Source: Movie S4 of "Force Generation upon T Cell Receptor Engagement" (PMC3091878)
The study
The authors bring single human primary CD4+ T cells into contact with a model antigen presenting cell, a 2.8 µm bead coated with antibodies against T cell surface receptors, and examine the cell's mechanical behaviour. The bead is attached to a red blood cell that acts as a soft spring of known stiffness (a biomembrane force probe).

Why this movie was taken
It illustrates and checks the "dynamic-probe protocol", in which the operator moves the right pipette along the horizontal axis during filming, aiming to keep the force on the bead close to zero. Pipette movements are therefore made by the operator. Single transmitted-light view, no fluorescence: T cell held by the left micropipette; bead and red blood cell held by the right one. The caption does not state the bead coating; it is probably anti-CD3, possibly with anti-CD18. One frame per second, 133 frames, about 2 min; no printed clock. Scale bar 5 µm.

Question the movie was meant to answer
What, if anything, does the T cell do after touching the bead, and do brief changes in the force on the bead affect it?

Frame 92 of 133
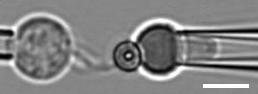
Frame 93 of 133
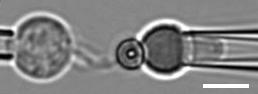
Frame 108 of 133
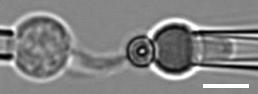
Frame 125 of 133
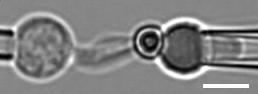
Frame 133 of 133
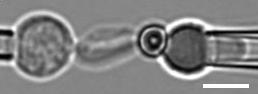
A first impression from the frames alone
The kink appears to drift toward the body while the bead moves away, as if new length is added at the bead end. Seen: the dark bend, a natural landmark, lies about midway along the process at frame 108 and nearer the body by frames 114-121, while the bead stays put or moves outward. The segment between kink and bead becomes longer and straighter, and the one between kink and body shorter. My by-eye estimate is a drift of several tenths of a µm to about 1 µm. Inference: this would fit actin assembly at the bead contact with rearward flow, as known for actin at T cell synapses. Growth only at the base should carry the kink outward. A kink is a shape, however, and could travel through the material as a bend.

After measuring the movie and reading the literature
T cell arm seems to grow from bead end
While a T cell pushes a bead away on a growing arm, visible marks along the arm drift back toward the cell (mainly so in 4 of 4 arms that could be measured), which suggests that new length is added near the bead; what is being added was not tested.

The decisive test, a bleached or photoactivated actin mark in the arm, cannot be run on these files, and the LifeAct movie gave no actin band that could be followed. What follows is therefore about motion, not molecules.

After touching a coated bead, a T cell grows an arm that pushes the bead away. The first reader saw a dark kink in the arm move back toward the cell while the bead moved out, and guessed that length is added at the bead.

The drift is real in this cell. The spot moves 0.85 µm toward the body between frames 108 and 114 and 1.39 µm by frame 121, about 0.11-0.14 µm/s. The bead edge moves out at 0.04 µm/s, so the kink-to-bead stretch grows from 3.0 to 4.8 µm. Spots inside the cell average -0.019 µm/s, though one of 13 reaches -0.167. The bead also moves in depth near frame 111-112, but the drift begins earlier and continues smoothly.

A kink may be a bend passing through material at rest, so other marks matter. Nine of ten bright tracks move inward and one moves outward; they represent only about four distinct marks. Texture matching agrees in frames 110-112, but windows near the bead and some after frame 121 read outward.

Among five other movies opened, three had a measurable arm, and all three drift mainly inward: 4 of 4 arms with this one, one cell each. S3 drifts back from frame 27 to 54 with dust nearly still, after a short outward phase. S6 drifts back from frame 23. S5 is weakest: the arm sweeps sideways early and marks move outward at frames 64-70.

Growth only at the base, or passive stretching, would carry marks outward, so addition near the bead with rearward transport fits best, at about 70%. Rearward membrane ruffles, or contraction together with tip addition, remain possible. That the material is actin is inferred: Latrunculin A abolishes pushing, LifeAct appears first at the contact but is later brightest at the base, which is ambiguous, and the speed resembles the 88 nm/s actin flow at flat anti-CD3 synapses.

The source paper credits actin polymerisation. Figure S3, tied to this movie, and Figure 2 plot bead displacement, with force in S3, and I found no statement of where length is added. Retrograde flow at T cell contacts is well known. What is left as new is the rearward drift inside a free, bead-pushing arm, and the inference that bead displacement underestimates assembly at the tip.

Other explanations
1. Bend travelling through stationary material. For: the kink is a shape, and the spot itself forms during f107-113. Against: texture away from the kink moves the same way and S3 and S6 show similar drift. 8%.
2. Rearward surface ruffles or folds, not bulk material. For: bright field shows shape and refractive index, and S3 outlines are ruffled. Against: internal texture also moves. Not excluded. 15%.
3. Defocus or tilt. For: the bead moves in z at f111-112. Against: drift starts by f105-110 and continues smoothly across it, and S3 drifts for about 110 s. 5% as main cause.
4. Contraction or retraction of the arm into the body while the distal part stretches or is re-formed. For: Figure S3 shows brief tension on the bead; a faint distal segment appears in S3 after f38; S5 drift at f70-95 occurs when the bead is no longer advancing. Against: S4's distal segment does not visibly thin. May coexist with tip assembly. 15%.
5. Growth at the base only. Predicts outward marks. Against: main drift is inward. For: S3 f23-26, S5 f64-70. Under 5% as the main mode; possible in brief phases.
The likelihoods overlap because 2 and 4 can coexist with tip addition.

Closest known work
Nearest opened: PMC2912367: Jurkat cells on anti-CD3 bilayers, GFP-actin speckles flow centripetally at a mean 88 nm/s, slowing inward; actin polymerises at the edge. Same stimulus class and speed; differs in being a flat synapse with labelled actin. PMC3091878 (source, opened): same arms and actin dependence, but no map of where length is added. Left as new: rearward drift of unlabelled marks within free, bead-pushing arms of primary human T cells while the bead advances. Abstract only: PMC4956410 and PMC5299216 (synapse flow under calcium control, bead carried by lamellipodial flow), PMC12849310 (flow in detached Dictyostelium). The search covered openly licensed titles and abstracts only, so earlier reports may exist.

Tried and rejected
Ring-template bead tracking jumped to the red blood cell after f110; replaced by the dark left edge. The rim estimate jumped between x 70 and 83 and was not used. The automatic mark tracker kept only bright marks because its threshold rejected dark ones; the kink was tracked separately. Late S4 pattern matching (f120-126) had low correlations, sideways motion or outward values and was not used in support. The LifeAct kymograph showed base accumulation but no trackable band. S9 was unsuitable. An earlier draft treated the ten tracks as independent and gave 80% to distal addition; both were reduced.

